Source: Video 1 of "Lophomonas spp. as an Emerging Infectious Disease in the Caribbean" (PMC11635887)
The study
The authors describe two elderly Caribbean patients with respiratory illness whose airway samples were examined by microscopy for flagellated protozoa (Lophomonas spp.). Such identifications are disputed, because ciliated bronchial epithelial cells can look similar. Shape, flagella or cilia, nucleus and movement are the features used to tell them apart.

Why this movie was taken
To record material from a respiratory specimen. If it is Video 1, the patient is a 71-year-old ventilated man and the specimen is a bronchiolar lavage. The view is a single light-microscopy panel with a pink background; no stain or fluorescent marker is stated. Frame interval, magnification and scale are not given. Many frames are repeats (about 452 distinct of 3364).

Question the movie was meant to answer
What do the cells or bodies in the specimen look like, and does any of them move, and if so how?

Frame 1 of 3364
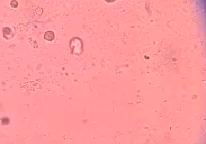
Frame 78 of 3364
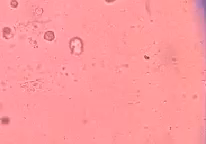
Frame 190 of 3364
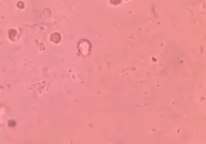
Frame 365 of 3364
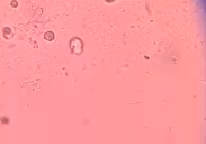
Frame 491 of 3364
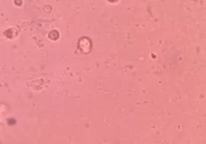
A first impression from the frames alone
One body in the field rocks rhythmically and alone. Seen: the oval's bright lower lobe swings from side to side about once every 12 file frames, roughly 15 swings per run. The long axis tilts by about 25-30 degrees while the opposite thick rim stays nearly still. The sphere, ring-shaped body, dark granule and thread do not share the rhythm, so camera or slide shake cannot explain it. Inference: a localised internal motor at that end, most likely dynein in cilia or flagella, so the oval is probably a living cell. The steady rhythm leans weakly toward a shed ciliated airway cell, but no filaments, terminal bar or nucleus are resolved.

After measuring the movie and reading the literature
A single airway body rocks to a beat
In one clip of a lung-wash sample, one oval body tilts back and forth by about 25 degrees with a very regular rhythm that four neighbouring controls do not share; this is the "to and fro" motion the paper already reports, and the movie cannot tell whether the body is a parasite or a shed airway cell.

In a field from a lung-wash sample, one oval body beside a grainy sphere rocks. This holds for one body in one clip. Three things the explanation needs are missing: filaments are not resolved, no frame rate is given, and no body of known identity is available for comparison.

Only every sixth frame can be read and the rhythm is about twelve frames, so alternation alone could mislead. The file, however, replays one clip 17 times and each replay catches different moments. Aligned on neighbouring objects, all 17 replays fall on one curve. The tilt swings about 25 degrees with a period of 12.36 file frames; 14 peaks are spaced 12.4 +/- 0.45 frames apart. Sphere, ring, granule, empty background and camera track have almost no power there. Frozen stretches are flat and intermediate angles are sampled, so shake and compression do not explain it. The thread beside the body was not tested.

The description needs one correction. Rotating the whole body by about 23 degrees takes one extreme to the other, raising the match from 0.76 to 0.97, and interior spots turn with it. The upper part gives smaller angles (14-17 degrees) than the lower (24-25). Its round outline makes that estimate weak, so some extra bending at the lobe remains possible.

The likely cause is cilia or flagella at one end, rocking the loose cell in reaction. That is inference. In the second patient's movie a rounded body with a visible tuft also rocks, over about 21 degrees against 8 degrees of scatter in its sphere. So 2 of 2 bodies rock, one per patient. Their apparent periods differ (12 and 61 frames) and the playback speeds are unknown. The wide movie of patient 1 shows the same body and is not independent.

Identity stays open. Regular rhythm and modest relative size lean towards a shed human ciliated cell, about 0.6. Against that, no terminal bar or columnar shape is visible, and the second patient's tuft is splayed rather than combed, which published criteria count towards a protozoan. Published reports also use rhythm in opposite ways.

The paper already reports the "to and fro" motion and uses it to diagnose Lophomonas, rejecting the ciliated-cell reading. The nearest paper opened, PMC4077114, shows the dispute is old. What is left as new is a measured period and angle with controls for one body, which is ordinary. A fast recording with resolved filaments, beside known brushed airway cells and cockroach-derived Lophomonas, would settle the identity.

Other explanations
1) Lophomonas or other flagellate, the authors' reading. For: round to piriform body, splayed tuft in patient 2. Against: in this movie no flagella or nucleus resolved, small relative size, no molecular test. About 0.25.
2) Slide, stage or camera shake. Against: camera x/y power at most 0.041 near 12.4 frames. Under 0.02.
3) Playback, duplicate-frame or compression artefact. Against: frozen stretches flat, intermediate angles sampled, wide movie consistent. Under 0.03.
4) Passive body pushed by a hidden neighbour's flow. For: cannot be excluded; the thread touching its lower left was not tested for rhythm, and the strongest outside signal over the cycle is on that side (sd 1.04 against about 0.25-0.3 background), though this may be only the thread drifting past. Against: the sphere about 30 px away does not follow. About 0.1.
5) Aliasing of a faster beat in the original recording. Would change the frequency, not the existence of motion. Not excluded.

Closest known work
PMC11635887 (source, opened in full): same body, same motion in words, read as parasite; no measurement.
PMC4077114 (opened in full): nearest paper on the dispute. Accepts that detached ciliary tufts can be confused with protozoa, cites Mu et al. on misdiagnosis; L. blattarum 20-60 micrometres, irregular flagellar movement. Concerns flagella, not body rocking; no traces.
PMC3996290 (passages read): rhythmic, synchronous, combed cilia mean ciliated cell; wavy, uneven flagella without terminal bar mean protozoa. No time series in the passages.
PMC10888071 (passages read): ICU series; supplementary videos of circular and wavy motion, not viewed; no quantification in the passages.
PMC11930038 (passages read): motile bodies with polar tuft 'lashing rhythmically', called Lophomonas; the opposite use of rhythm to PMC3996290.
PMC12199965 (passages read): lavage video. Its references list Mewara et al. 'Jumping the gun', not found by my search and not read; Li and Gao 2016 also not found.
Left as new: only the measured period and angle, the matched controls and the whole-body rotation, for one body.

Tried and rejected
Tilt from a fixed window failed late in each run because the oval drifts; replaced by a window following the body. Swimming: not supported. Halo of beating cilia beyond the lobe: not convincing; outside signal is 0.3-0.6 on the lobe side against about 0.25-0.3 background, and strongest (1.04) on the thread side. Size of the patient-2 cell was unstable (24-44 px) and is not used. First patient-2 period (11.9 frames) was an alias because the search stopped at 60; redone to 100. First patient-2 tilt measure, from the dark bar, was too noisy and was replaced by rotation matching. In my earlier draft I said the thread and specks do not follow the rhythm; only their drift was measured, so that is withdrawn.

